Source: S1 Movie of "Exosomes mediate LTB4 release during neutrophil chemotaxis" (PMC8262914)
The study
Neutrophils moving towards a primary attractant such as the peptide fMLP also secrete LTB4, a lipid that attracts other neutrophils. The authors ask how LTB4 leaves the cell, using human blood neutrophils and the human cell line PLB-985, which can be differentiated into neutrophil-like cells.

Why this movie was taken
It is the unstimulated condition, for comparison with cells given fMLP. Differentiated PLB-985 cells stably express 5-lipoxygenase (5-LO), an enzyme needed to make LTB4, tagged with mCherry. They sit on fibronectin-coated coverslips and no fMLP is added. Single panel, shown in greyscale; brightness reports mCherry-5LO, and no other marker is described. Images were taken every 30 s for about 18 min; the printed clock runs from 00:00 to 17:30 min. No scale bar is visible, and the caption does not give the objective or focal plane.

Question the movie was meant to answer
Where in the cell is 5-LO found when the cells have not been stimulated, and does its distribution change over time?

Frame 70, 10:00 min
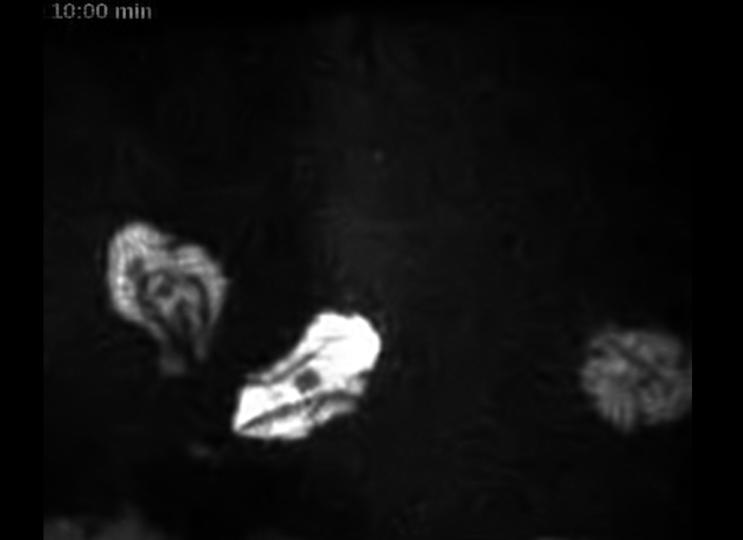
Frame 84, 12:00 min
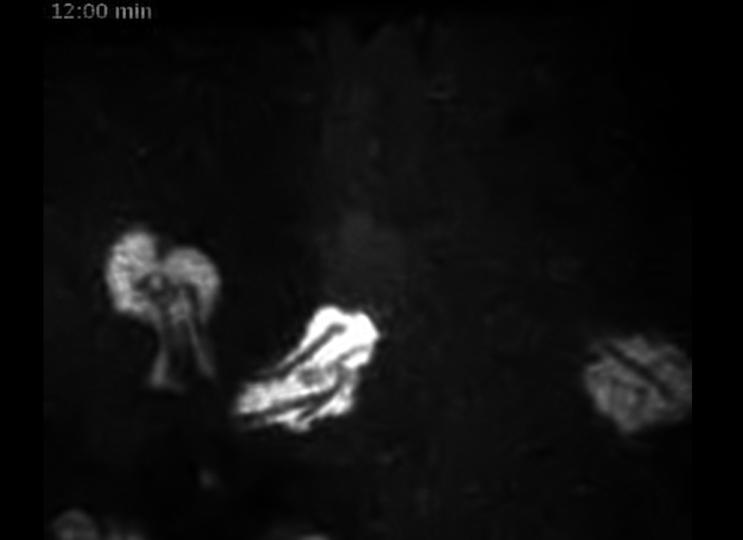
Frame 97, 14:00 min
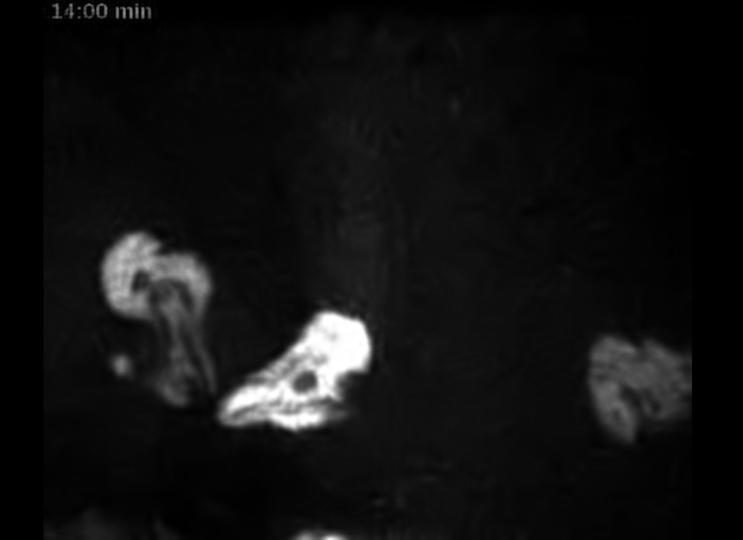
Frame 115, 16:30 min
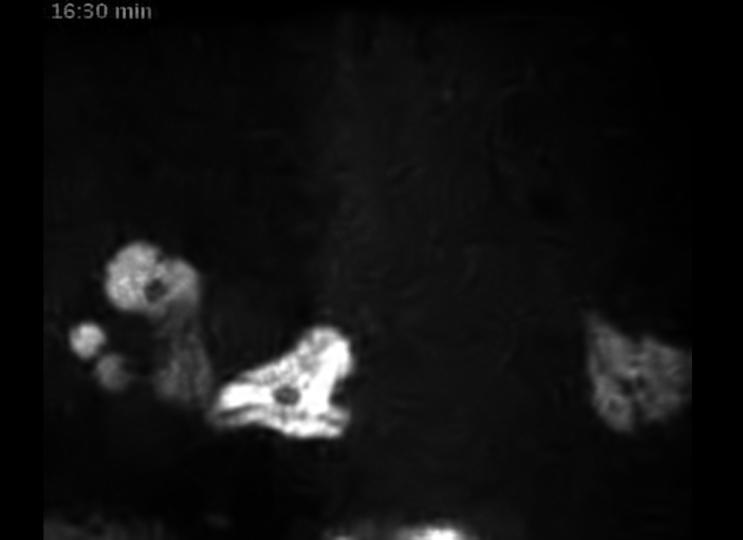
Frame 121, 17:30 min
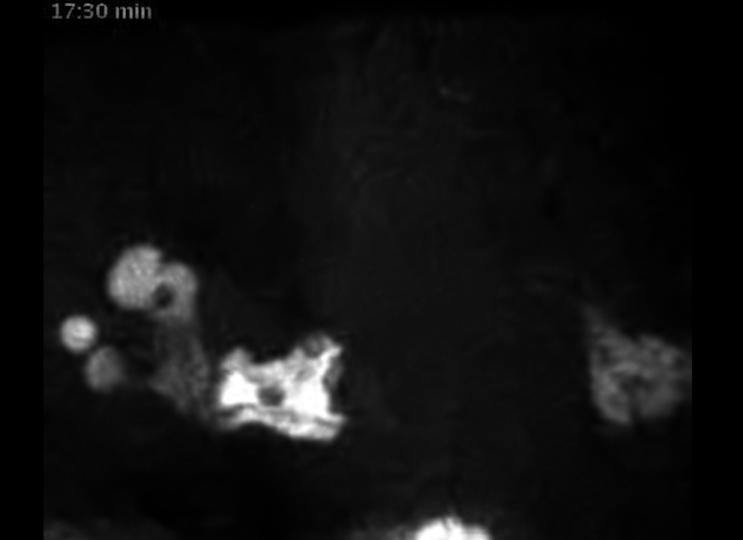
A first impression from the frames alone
The bright cell nearly touches the neighbour's tail, then collapses its front and extends toward that tail. Seen: from 10:00 the crescent cell's tail lengthens toward the bright cell while the bright cell's rear tip reaches toward the tail. By 14:00 the two labelled ends almost meet. The bright cell's front then withdraws, its dark spot shifts toward the tail, and at 17:30 a blunt lobe lies beside the tail. The notes treat the reversal as internal to the cell and do not mention that near contact comes first. Established: LTB4 recruits neighbouring neutrophils. Inference: the tail could be a local cue, through contact, adhesion or spontaneously released LTB4, that reorients the bright cell without fMLP. If the labelled bodies are nuclei, the real cell edges could have touched earlier. This is one event, so coincidence or spontaneous repolarisation is quite possible.

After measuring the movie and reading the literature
A labelled nucleus changes shape near a neighbour
In one pair of unstimulated neutrophil-like cells, two glowing bodies come to touch while one changes shape, but the bodies are mainly nuclei, the true cell edges are unseen, and one event cannot show that one cell reoriented the other.

First, what cannot be tested: whether a neighbour turned this cell. That needs a membrane marker, many pairs against isolated cells and an LTB4 block. Here there is 1 event in 1 movie, and none of the 4 other movies opened has an unstimulated close pair.

What glows is mainly the nucleus. The paper says 5-LO is nuclear in resting cells, S1A Fig shows similar grooved bodies overlapping DAPI, and S3 and S4 show such nuclei inside larger dim cytoplasm. The "front" and "rear tip" of the bright cell are thus nuclear lobes. The crescent's dim tail may be nucleus or cytoplasm. No cell outline could be recovered.

The approach is real. The labelled gap falls from 48 px at 10:00 to 13 px at 14:00, and the signals merge at 15:30, or somewhat earlier under strong brightening. The upper-right lobe withdraws 44 px by 17:30, and a blunt upper-left lobe appears in the last unique image.

The order is unresolved. Withdrawal begins between 12:00 and 13:30, with the gap at about 35 to 18 px, across a focus excursion and a missing image. It then runs at about 9 px/min before merging and 10.5 px/min after, without a break, and the tip nearest the tail does not advance along its axis. Two measurements favour the first reader: about 34 of the 44 px of withdrawal come after 14:00, and leftward drift rises from about 4 to 7.5 px/min after merging.

Spontaneous change is the simplest reading, but inferred. The same nucleus moved about 55 px in the first five minutes and built the upper-right lobe without label contact. Mobile, deformable neutrophil nuclei are well known. Against this, the separate right-hand body changed less over the same final minutes (overlap 0.92-0.96 against 0.78-0.90), so it is no example of equal spontaneous change.

An LTB4 cue from the tail has no direct support: the paper reports low LTB4 and little or no exosome release in unstimulated neutrophils, though in populations. Contact of unseen membranes stays possible. The one close encounter in S3 gave no collapse or reversal, but under fMLP.

Verdict: approach and lobe withdrawal seen; sequence unresolved; cause untested. Nothing new is shown, and interest is low.

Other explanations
1. Contact or adhesion of unseen cell edges changes the bright cell's polarity (about 15%). For: bodies end up touching, 34 of 44 px of withdrawal come after 14:00, leftward drift rises after merging, the late lobe lies beside the tail. Against: no break in withdrawal rate at label merging; the SW tip does not advance; 1 event. Untested: no cell outline is visible even with strong brightening.
2. Spontaneous LTB4 or exosomes from the tail attract the bright cell (about 3%). For: neutrophils migrate towards LTB4 (S5, mean downward cosine 0.78). Against: the paper reports primarily low LTB4 in resting neutrophils and little or no exosome release without stimulus, and low exosomal LTB4 in buffer (Fig 2H). These are population data from human neutrophils, not this pair. No inhibitor was used.
3. Focus drift, detachment or photodamage is the main cause (about 12%). For: focus excursion; bright-body area 11390 to 8986 px and integrated signal 2047 to 1525 thousand from 10:30 to 17:30. Against: the right body's mean is stable over the same time (58.6 to 56.1), so global defocus or bleaching is not enough; local detachment is untested.

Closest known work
Nearest: PMC6288403 (opened, passages read), review: neutrophils often show multi-directional extensions; the nucleus is usually posterior-central but may move towards the leading edge. Same: a mobile nucleus whose ends do not define front and rear. Differs: no neighbour effect. PMC6250837 (opened, passages), review: soft nucleus whose lobes enter pseudopods, mostly in squeezing. PMC8595366 (opened, passages): weakly polarised, slow HL-60 cells reverse more readily to an optogenetic rear input; not a neighbour. PMC10553818 (opened, passages): local Rac inhibition destabilises fronts. PMC8262914 (opened): same movie, nuclear 5-LO only. PMC4509518 and PMC2927909 (search results only): contact inhibition of locomotion; here the side away from the neighbour withdrew, so the geometry differs. Left as new: nothing shown; only an untested possibility of contact-linked repolarisation.

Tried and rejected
First segmentation failed, redone. The row-wise gap in a check latched onto grooves inside the bright body and was discarded; the distance-map gap of a check is used, valid only until merging at 15:30. Dark-spot positions in frames 8-22, 84 and 87 are failures and unused. Overlap values that span focus jumps (2:30, 3:00, 7:30, 8:00, 12:00-13:30) are not used as shape change; the crescent's overlaps are not used because head and tail separate at the threshold. Strong brightening gave no usable cell outline. My earlier statement that the right body's outline change supports spontaneous change is withdrawn: its overlap stays at 0.92-0.97 from 14:00 on. My earlier claim that the order was contradicted is narrowed to unresolved. Neighbour attraction in S5: crash, then downward chemotaxis recovered (0.83 fMLP, 0.78 LTB4), but only 17 buffer steps; exosome 0.01 +/- 0.04, fMLP 0.07 +/- 0.03 and LTB4 -0.11 +/- 0.04 to the nearest neighbour are stimulated primary neutrophils with dependent steps and say little about this pair. The round bodies left of the tail (58 to 2966 px from 13:30 to 17:30, head 8112 to 6151 px) may be lobes of the crescent cell or another cell; not resolved.

